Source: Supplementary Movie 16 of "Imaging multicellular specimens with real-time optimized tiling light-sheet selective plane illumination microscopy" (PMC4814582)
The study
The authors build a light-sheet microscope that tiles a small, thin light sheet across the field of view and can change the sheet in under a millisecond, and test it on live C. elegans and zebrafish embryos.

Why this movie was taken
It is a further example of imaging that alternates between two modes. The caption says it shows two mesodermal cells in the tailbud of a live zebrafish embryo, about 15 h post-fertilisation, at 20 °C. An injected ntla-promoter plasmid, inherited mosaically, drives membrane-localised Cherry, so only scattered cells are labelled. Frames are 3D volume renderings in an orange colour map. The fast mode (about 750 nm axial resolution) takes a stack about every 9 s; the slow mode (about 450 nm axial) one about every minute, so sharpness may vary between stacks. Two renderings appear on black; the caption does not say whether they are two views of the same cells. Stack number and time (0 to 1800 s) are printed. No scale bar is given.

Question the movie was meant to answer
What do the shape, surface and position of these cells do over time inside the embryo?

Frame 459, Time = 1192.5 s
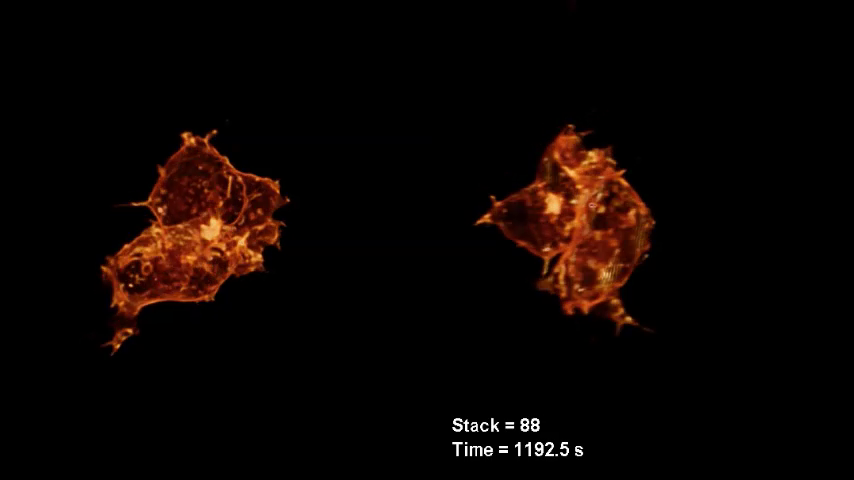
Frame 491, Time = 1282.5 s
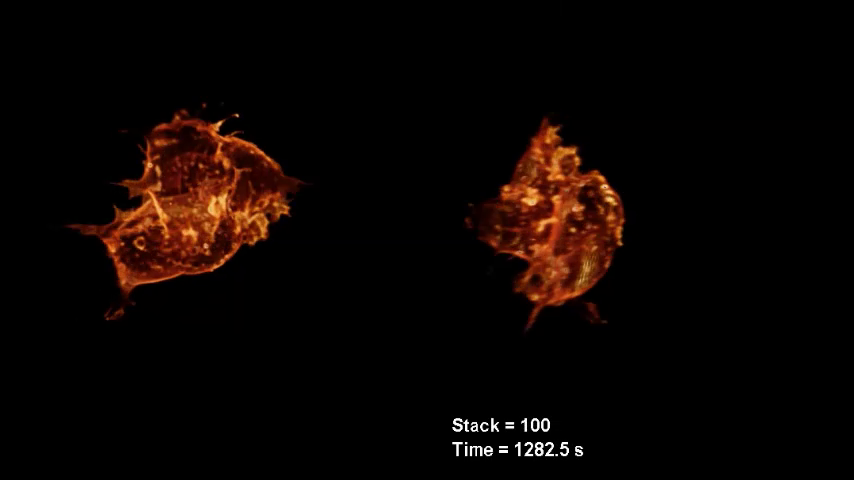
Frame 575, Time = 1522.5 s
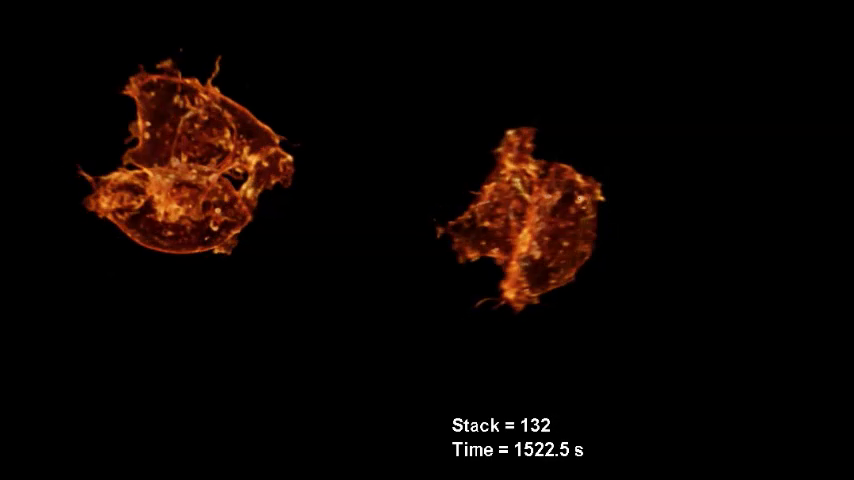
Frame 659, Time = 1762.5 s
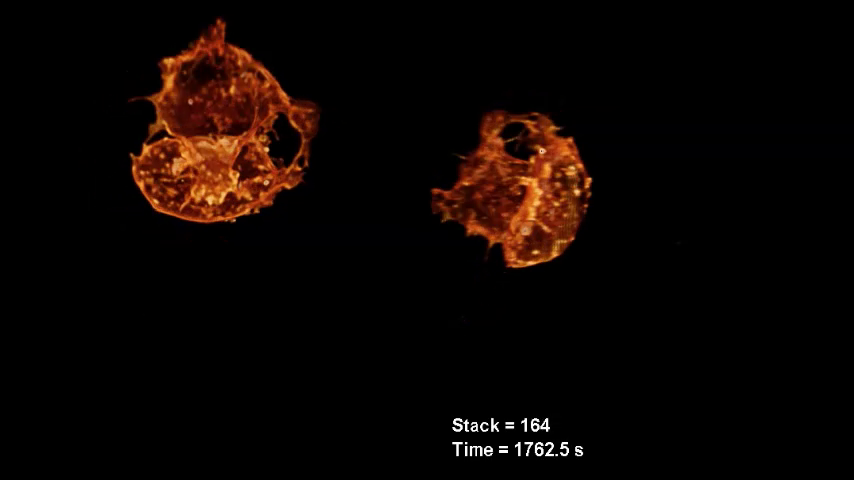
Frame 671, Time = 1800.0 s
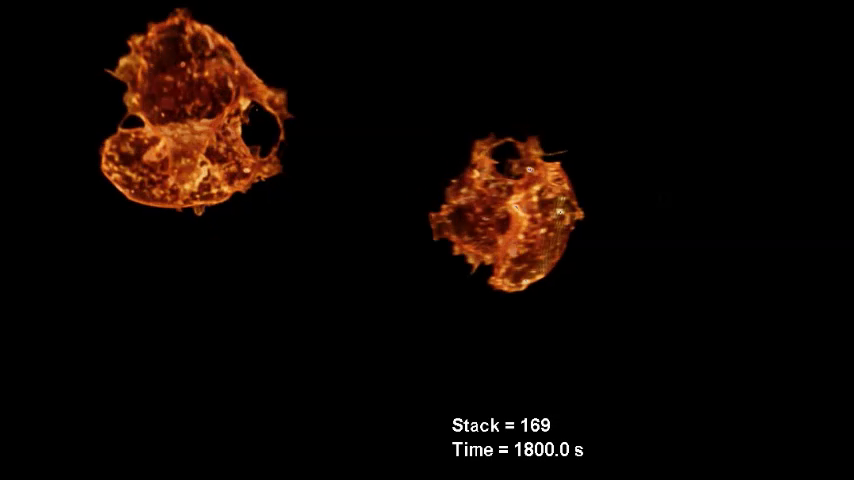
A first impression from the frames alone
A rounded through-opening forms between the two cells, bounded by a thin arch still attached at both ends. A slit near 1447 s becomes a wide, smooth-edged opening visible in both renderings, while the lobe outside it thins into a strand and the central contact persists. A second gap opens on the other side by about 1702 s. Simple detachment would free one end of the lobe first; a hole enclosed by a persistent bridge also suits an unlabelled cell or process pushing between the pair, or a fluid pocket opening under pressure. The rounded outline may be the negative imprint of an unseen neighbour, making this a possible intercalation event caught by mosaic labelling.

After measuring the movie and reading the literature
Separating embryo cells stay joined around a gap
In one pair of fish embryo cells a small, thread-crossed hole opens at the edge of their contact and widens while a thin outer bridge stays attached; uneven pulling apart is the simplest reading, but what opens or fills the hole was not tested and an unseen neighbour cannot be excluded.

This is one event in one cell pair. Three tests the explanation needs could not be run: what fills the hole (no second label or dye), whether the bridge is under tension, and the true depth (no original stacks). Matching the two renderings as views of the same cells gave only weak support.

What is seen: two membrane-labelled mesodermal cells in a zebrafish tailbud, in broad contact by about 1350 s, lose contact near one edge. A small pit crossed by threads appears at about 1420-1450 s in the left rendering, is an enclosed dark hole by about 1456 s and grows unevenly from 27 to 1168 px by 1800 s, shrinking twice on the way. The second rendering shows it only from about 1545 s. The interior is near background, whereas the thin lobe beside it reads 64/255, so a comparable labelled sheet would be visible. The left rim stays closed in every sampled frame; the right rim is faint at two moments. The observation holds.

Some details need correcting. The outline is often spiky and thread-crossed rather than smooth. A second hole inside the lobe merges with the first near 1650 s. The arch begins as a lobe plus one strand, thickens around 1700-1740 s, then thins. The opposite gap is measurable by about 1650 s, earlier than stated.

The first reader argued that simple detachment would free one end of the lobe first. In the other pair, Movie 14, a gap in a separating contact is likewise enclosed by strands and the outer attachment later lets go. So enclosed gaps occur in 2 of 2 separating contacts, and a bridge alone does not require an intruder. But Movie 14 does not show a hole starting inside the contact: a slit comes first, and it is enclosed at only 6 of 10 sampled frames. An enclosed start is therefore 1 of 2, and rebridging by new contact is a real rival.

I favour uneven peeling with a late-held bridge, about 55%. New contact closing a loop, an unlabelled neighbour and a fluid pocket all remain open. Threads across the hole during early growth count against a solid intruder, but they could lie in front of or behind one.

Fig. 5 shows the other pair, and the passages I read describe only migrating cells with lamellar protrusions. The nearest known work I opened, in frog gastrula mesoderm, already reports gaps that grow and shrink, peeling margins and rebridging. What remains new is a 3D example in live zebrafish tailbud. A dye and a second membrane marker would decide what fills the hole.

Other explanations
(a) New contact closing a loop: a lobe or filopodium touches the other cell and encloses space already open (about 18%). For: the strand is thin at 591-611 and the arch and its foot thicken later; in Movie 14 the gap is enclosed on and off. Against: in Movie 16 a hole was already enclosed at 551-587. Peeling and rebridging may both occur. (b) Unlabelled cell or process pushing in (about 15%). For: mosaic labelling hides neighbours; the right-view hole is rounded in several frames. Against: threads cross the space during early growth, though they could lie in front of or behind an intruder; the left outline is irregular and changes by merging. Not excluded, above all after about 1700 s when few threads cross, or as later filling. (c) Fluid pocket under pressure (about 8%). For: enclosed onset; extracellular space is present in this tissue. Against: spiky, thread-crossed rim and two falls in area (projection may contribute). Not excluded. (d) Projection or rendering artefact, or dim membrane across the hole (about 4%). Against: interior close to background in both renderings while the thin lobe reads 64/255. The display floor is unknown.

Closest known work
Nearest, PMC12448319 (opened by keyword): Xenopus gastrula prechordal mesoderm explants; gaps that grow and shrink, cells peeling apart at contact margins, new contacts made across gaps. Same: gaps bounded by persisting contacts between mesoderm cells, with both peeling and rebridging. Differs, and what is left as new: a 3D rendering of one such gap between two mosaic-labelled cells in a live zebrafish tailbud, with threads across it and a lasting outer arch. PMC9812792 (opened by keyword): zebrafish presomitic mesoderm has extracellular spaces, protrusions between cells and contact-length changes over 1-2 min; no single-contact hole in the passages read. PMC12633790 (opened by keyword): the zebrafish progenitor zone is fluid with frequent neighbour exchange; no contact-hole sequence in those passages. PMC10656516 (opened by keyword): hydraulic blisters at adhered lipid membranes, relevant to the fluid rival. PMC2231375 (opened by keyword): N-cadherin loss scatters tailbud cells; no contact holes in those passages. PMC5450835, PMC10861091, PMC2994655: search results only, not opened.

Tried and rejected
Silhouette matching between the renderings during the 600 s rotation, to prove two views of the same cells: weak; the shared beaded arm, spherical bleb and tail make it likely only. My earlier reading that Movie 14 also opens from the inside is dropped: the measurements show a slit first and an intermittently closed gap. Hole counts at threshold 35 picked up dark patches inside cells, so I used lower thresholds with an enclosing-rim test. Frames 539-547 right-hand hits are a filopodial loop. One lobe box at frame 631 missed the lobe (value 1) and is not used. No physical size: Movie 16 has no scale bar and my scale-bar read of Movie 14 failed. Thread breakage was judged by eye, not tracked.

